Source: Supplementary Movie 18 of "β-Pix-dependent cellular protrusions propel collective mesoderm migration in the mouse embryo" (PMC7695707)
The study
The authors image living mouse embryos at about E7.5, during gastrulation, and compare wild-type embryos with embryos lacking β-Pix (Arhgef7), an activator of Rac1 and Cdc42, in the epiblast and its derivatives. They study mesoderm cell shape, protrusions and movement in 3D.

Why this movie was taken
It is the wild-type case; Supplementary Movie 19 is the mutant counterpart. Green is membrane-GFP in a rendered sagittal confocal view of the mesodermal wing. Selected mesoderm cells are overlaid as 3D surfaces built from hand-drawn outlines. Magenta marks volume gained between two consecutive time points (protrusions); grey marks the unchanged cell body. Each sphere is a cell's centroid and each line its longest axis; the meaning of the sphere and line colours is not stated. Single panel, 12 frames. The methods compare surfaces 5 min apart, but this movie's interval is not confirmed. No clock, scale bar or embryo-axis labels are visible in the frames seen.

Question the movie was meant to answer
Where do individual cells extend protrusions over time, and how do these relate to each cell's long axis, its movement and its neighbours?

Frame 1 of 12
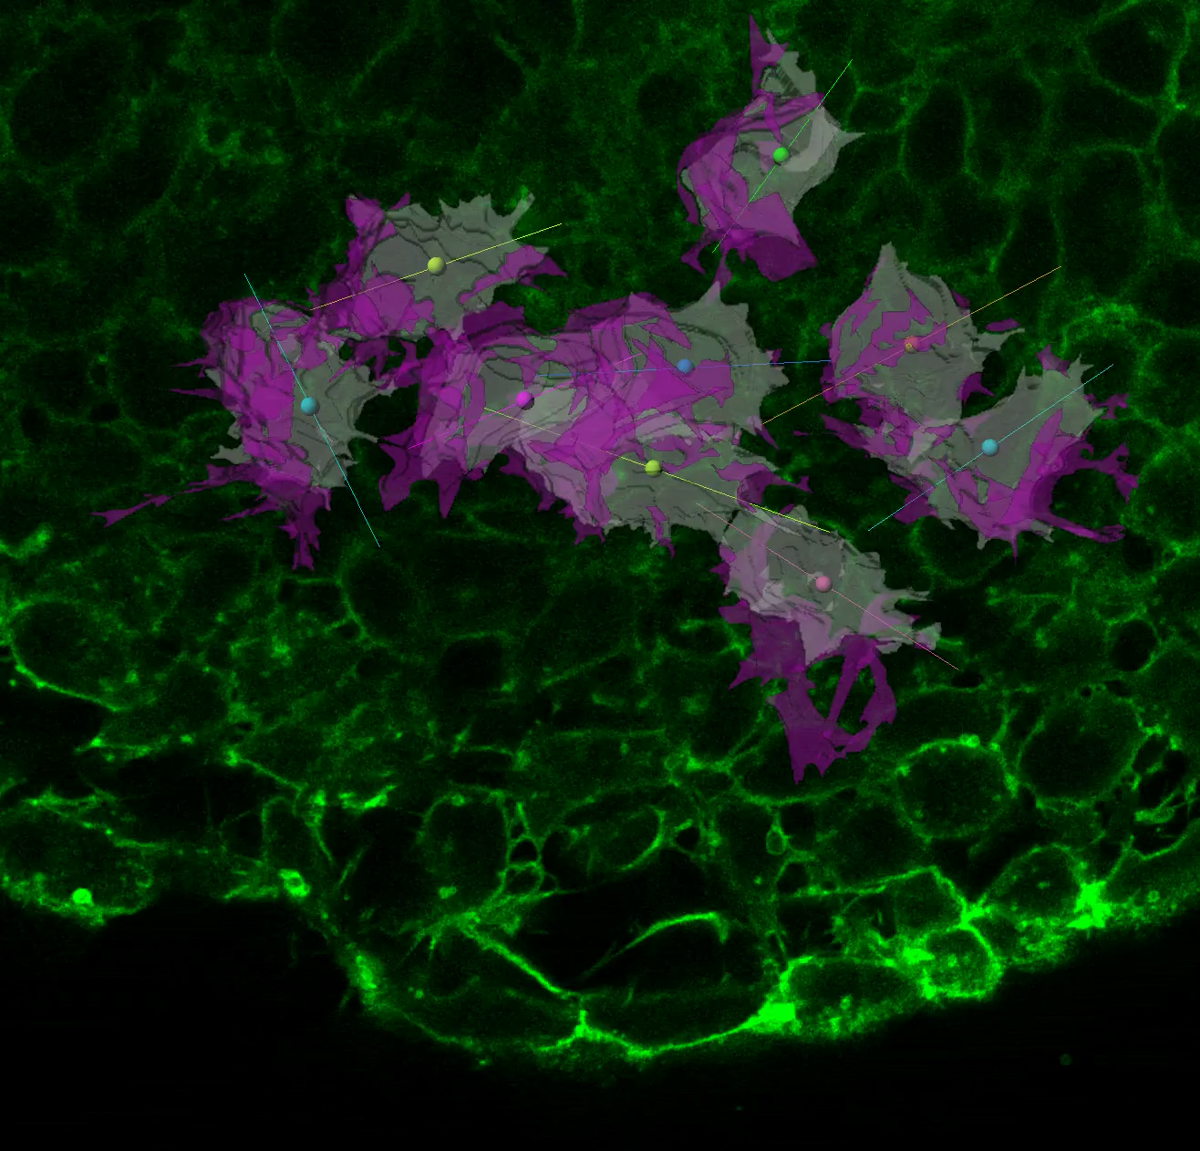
The mesodermal wing of a gastrulating mouse embryo is a loose population of cells that have left the epiblast through the primitive streak and migrate between epiblast and visceral endoderm. In migrating cells generally, Rac1 drives branched actin that pushes out broad lamellipodia, while Cdc42 helps set polarity and filopodia; β-Pix activates both, and here it is intact. Membrane-GFP outlines the surrounding tissue, including large, strongly outlined cells along the embryo's outer edge, probably visceral endoderm.

Nine selected mesoderm cells are protruding, and most gain volume unevenly. A companion reconstruction of the same cells shows that the gain marked here is what each cell adds by the next time point, whereas centroid and axis describe the cell now. The three crowded central cells and the two beside them gain much of it on the same side, suggesting a shared direction, although displacement of the whole cell also registers as gain. The cell nearest the outer layer is pushing a broad, perforated, forked protrusion toward that layer, at an angle to its present long axis, and the cell at the far end of the group gains along its flank while extending thin processes. The right-hand pair gains in smaller patches on several sides. Neighbours overlap in projection, so contact is possible but unproven.

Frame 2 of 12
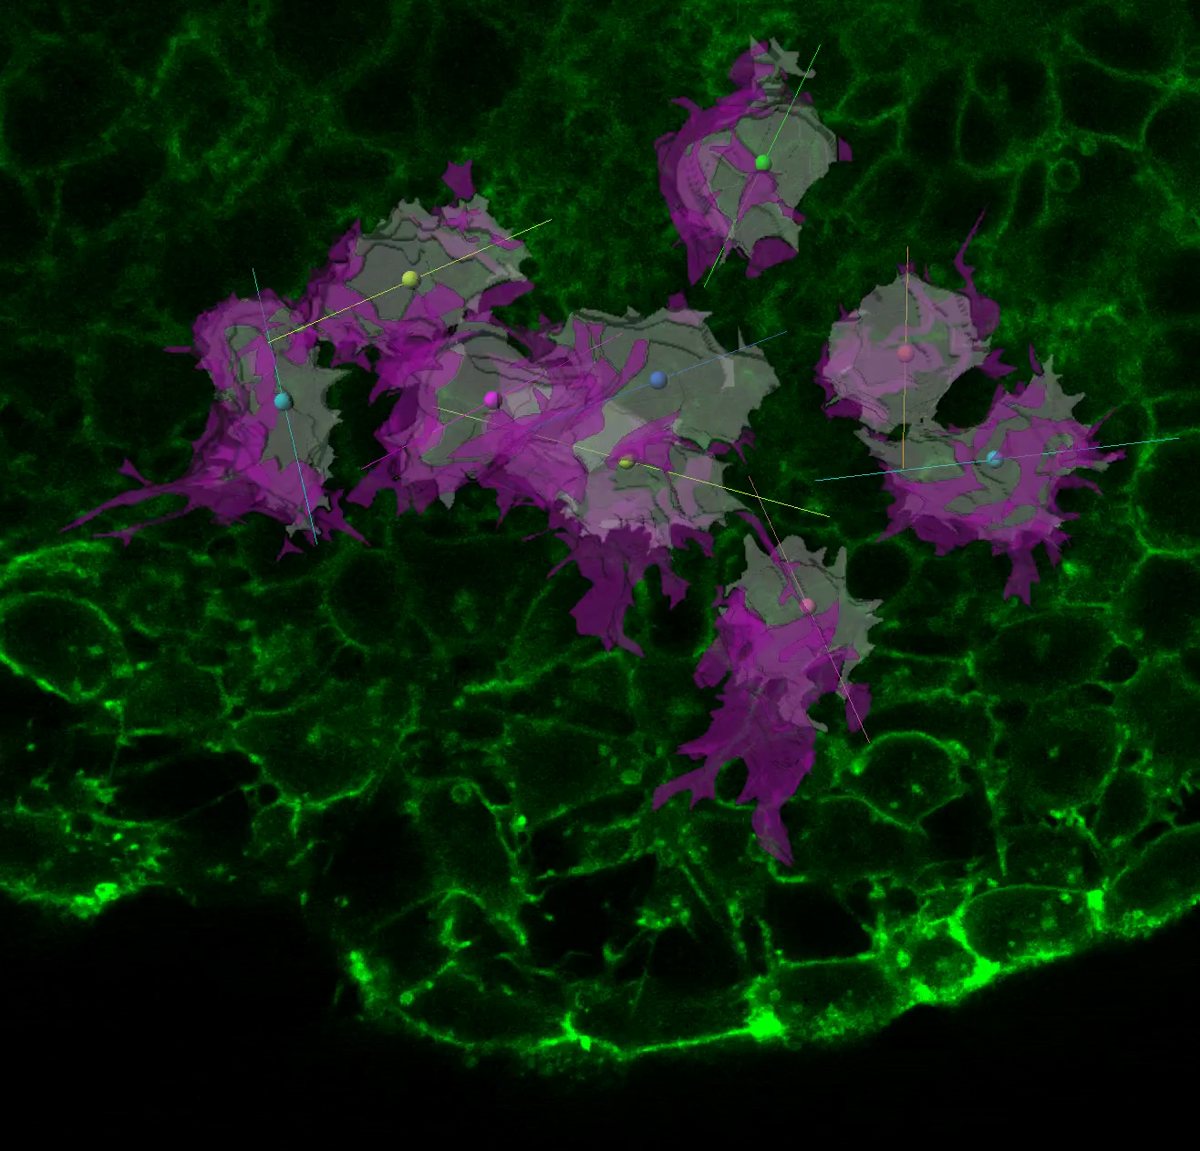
The mesoderm cells shift toward the side where they gained volume: the central and far end cells move about 3 µm that way while the right-hand pair barely advances, so uniform embryo drift alone cannot explain the movement, though the surrounding tissue shifts sideways by perhaps half as much. The cell nearest the outer layer gives the clearest sequence. Over the interval in which it pushed out its fork, its centroid moved toward the outer layer, its far flank drew in and its long axis swung toward the fork. Protrusion and axis turning therefore happened together at this time resolution, probably as actin-driven extension lengthened the front while contraction retracted the rear. The cell goes on to lengthen the fork into a two-pronged protrusion. A thin process bridges the gap that is opening behind it. The companion reconstruction suggests that the lower central cell sends it, touching or overlapping the departing cell.

That lower central cell also extends a new broad protrusion toward the outer layer, across its axis. The right-hand pair replaces some processes and their axes swing without much travel; in such rounded cells, the longest axis is a weak guide to polarity.

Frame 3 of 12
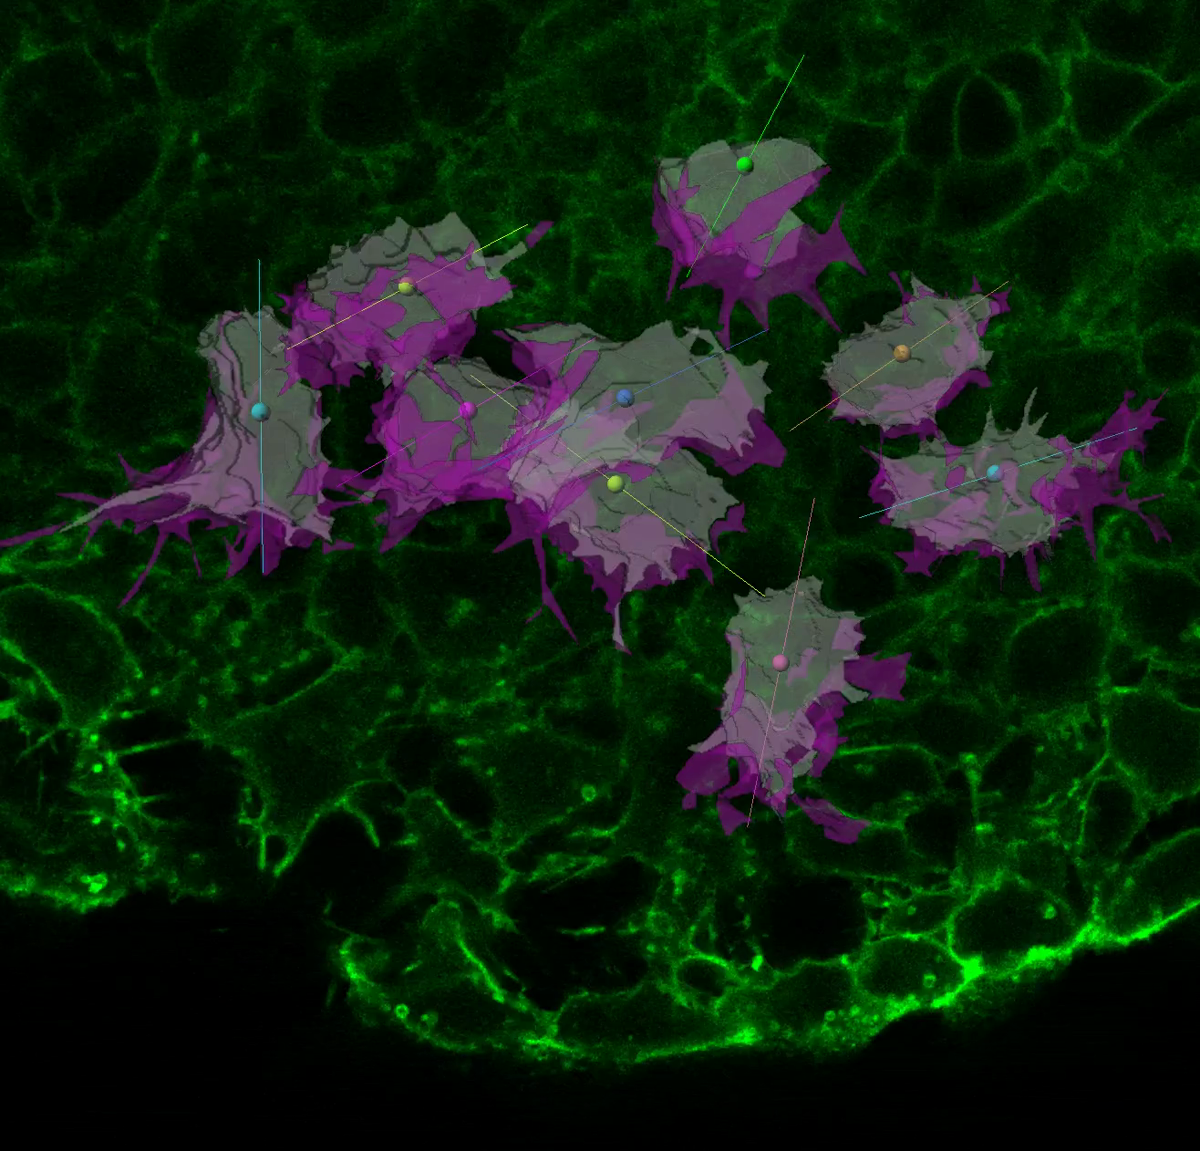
The cell nearest the outer layer carries its body outward: its centroid makes the largest advance in the group, about 7 µm, and its long axis now runs along the protrusion it began two frames ago. Here the fork did come before much of the travel, as expected if it gained traction. The forward prong is then not simply extended. It shortens while short lobes fan out around the front and a new one forms on the flank, suggesting that actin growth is repeatedly redirected as the body catches up. The thin process behind it has gone, so any link to the neighbour was brief.

Other mesoderm cells differ in how long their protrusions last. The far end cell keeps and lengthens its thin processes. The lower central cell shifted outward as its broad protrusion formed, but that protrusion now dwindles to fine strands. The uppermost cell loses its trailing process and spreads a spiked front on the opposite side, consistent with rear retraction. In the right-hand pair, one cell becomes quieter while the other branches away from the group's direction, with little travel, so protrusion alone does not guarantee movement.

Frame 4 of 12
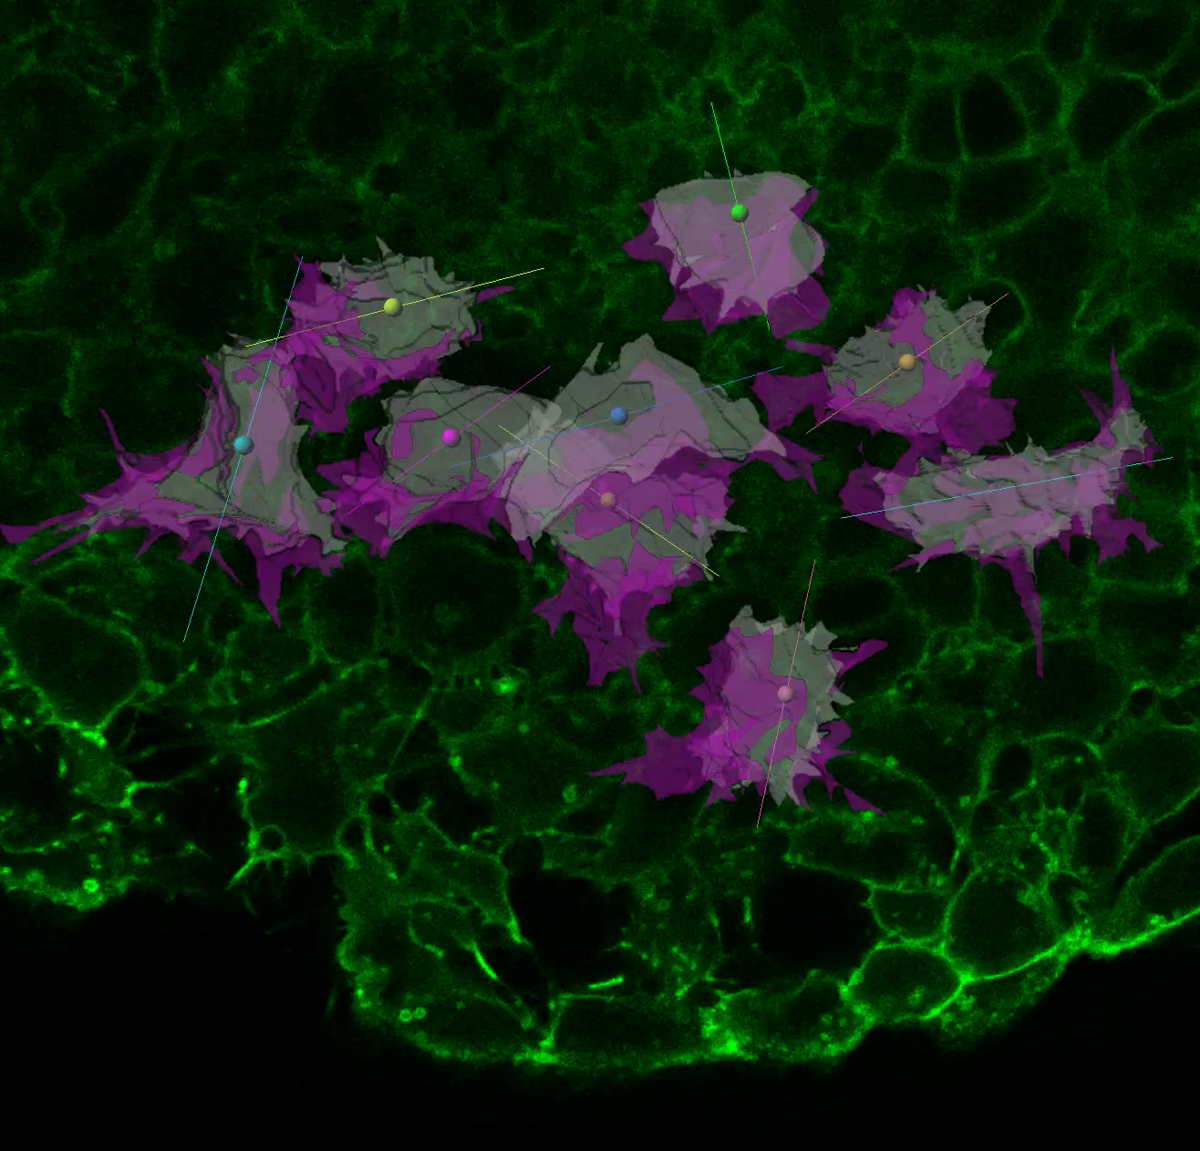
The mesoderm cells keep moving toward the outer layer, whose own edge moves about 1 µm the same way. The uppermost cell makes the largest advance, about 5 µm, over the same interval in which its spiked front formed; its axis turns, and the thin spikes now give way to broad lobes. The far end cell gives a true sequence: its long processes have persisted since the start, and only in the last two intervals do its centroid and axis move toward them, as would happen if they anchor and pull.

Thin extensions can also precede broad ones. The lower central cell pushes a wide protrusion into the area its fine strands had reached, still across its axis. The cell nearest the outer layer still advances, but its front lobes retract and a pointed process grows sideways.

The quieter right-hand cell resumes protruding on opposite sides, one lobe toward the central cluster, yet barely travels; opposing protrusions probably cancel. Its neighbour sends out a long, thin process across its axis.

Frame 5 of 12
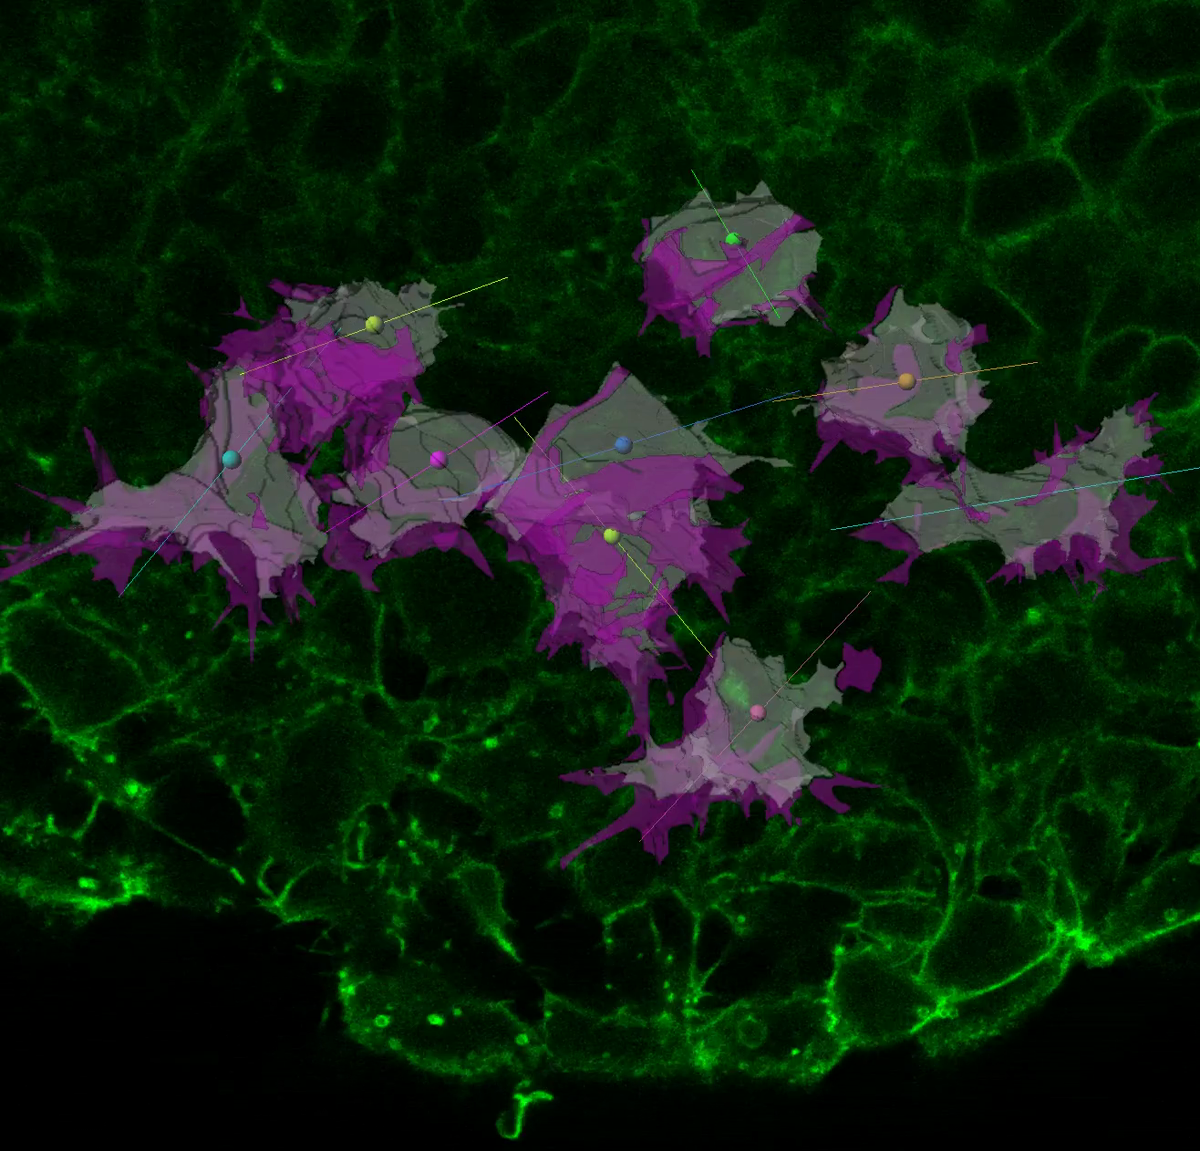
The mesoderm cells keep advancing toward the outer layer, but that layer's edge moves 1–2 µm the same way and surrounding tissue also shifts, so only the faster cells clearly migrate. The lower central cell makes the largest advance, about 4 µm, as its broad protrusion becomes part of the cell; the fine strands that came first lay in this direction, and the axis steepens the same way. The far end cell swings its axis further toward its persistent processes, with its centroid following. The cell nearest the outer layer swings its axis toward its sideways process in the same interval that process grew; it is now thickening into cell body and sends out finer tips. Some surviving protrusions thus appear to guide the next axis, probably because they adhere and bear traction.

The lower central cell also extends a thin process that reaches the flank of the cell ahead in this projection, so contact between them may recur.

In the right-hand pair, the lobe toward the central cluster and the neighbour's long process both retract. The lobed cell shifts no more than the surrounding tissue, consistent with those extensions being exploratory.

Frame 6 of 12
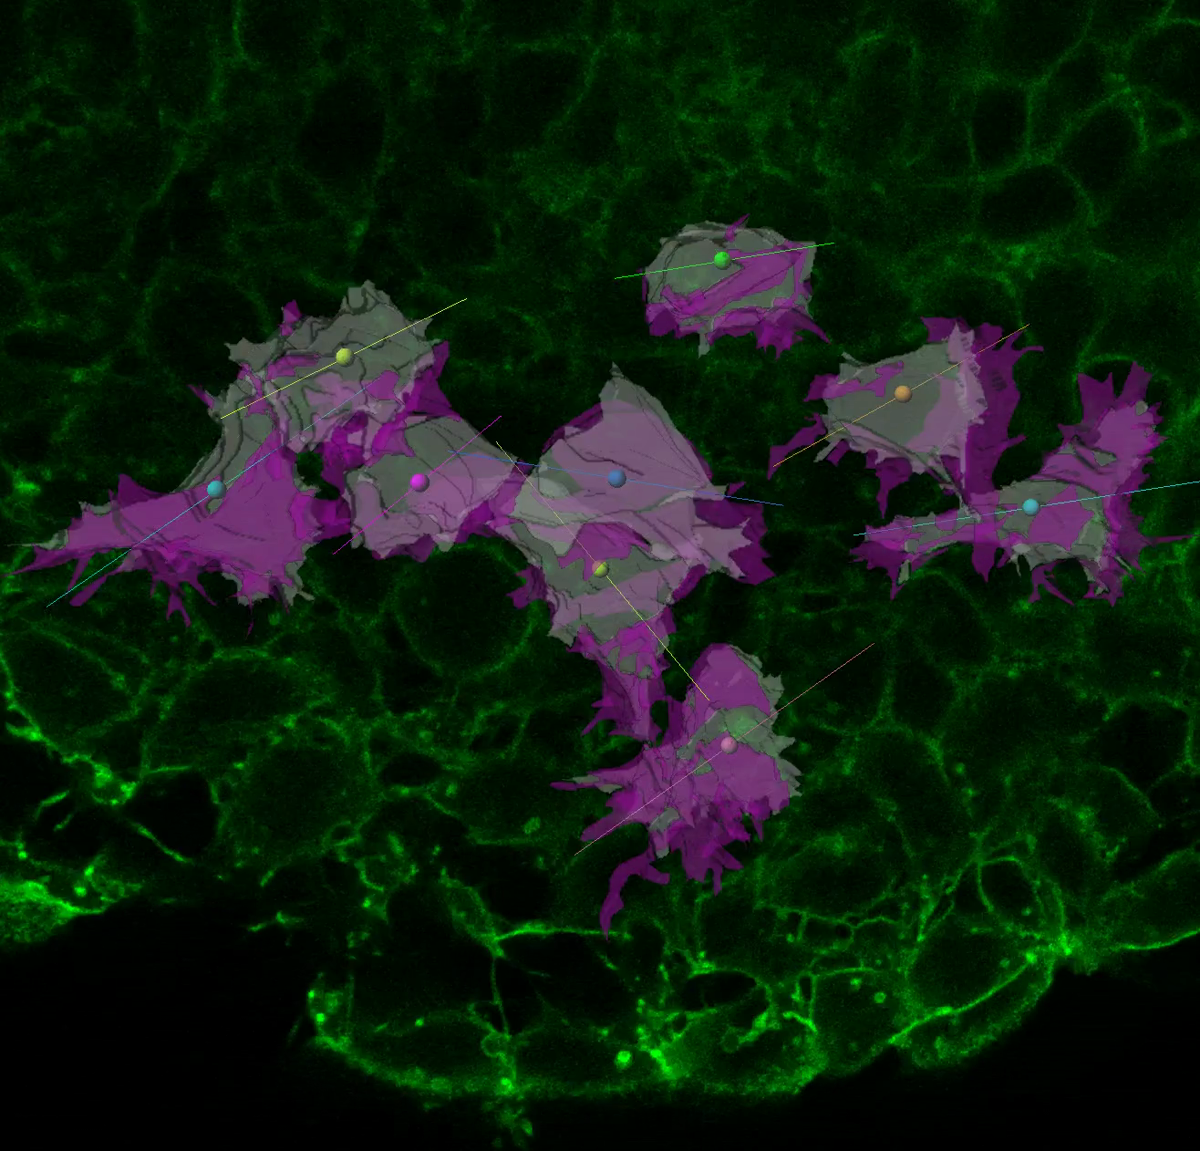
The mesoderm cells advance while the whole tissue moves. The upper cell beside the far end one and the cell nearest the outer layer each travel about 5 µm, the largest steps, but the outer layer shifts by perhaps 2–4 µm in much the same direction, so a good part of this movement is shared. The right-hand pair moves less; the one of the two that can be followed does not outpace the outer layer.

Fine processes are maturing into broader ones: the lower central cell's thin process thickens into a stalk still near the flank of the cell ahead, and the far end cell fills the space between its prongs, probably by branched actin growth. The cell nearest the outer layer loses its rear, side-pointing process and extends a long curved one toward that layer.

The uppermost cell draws in its rear while its front holds, so its axis swings across its travel; retraction probably contributes, so an axis can turn without a new leading protrusion. In the right-hand pair, one cell extends a broad flank process that overlaps its neighbour, while the neighbour lengthens at opposite ends.

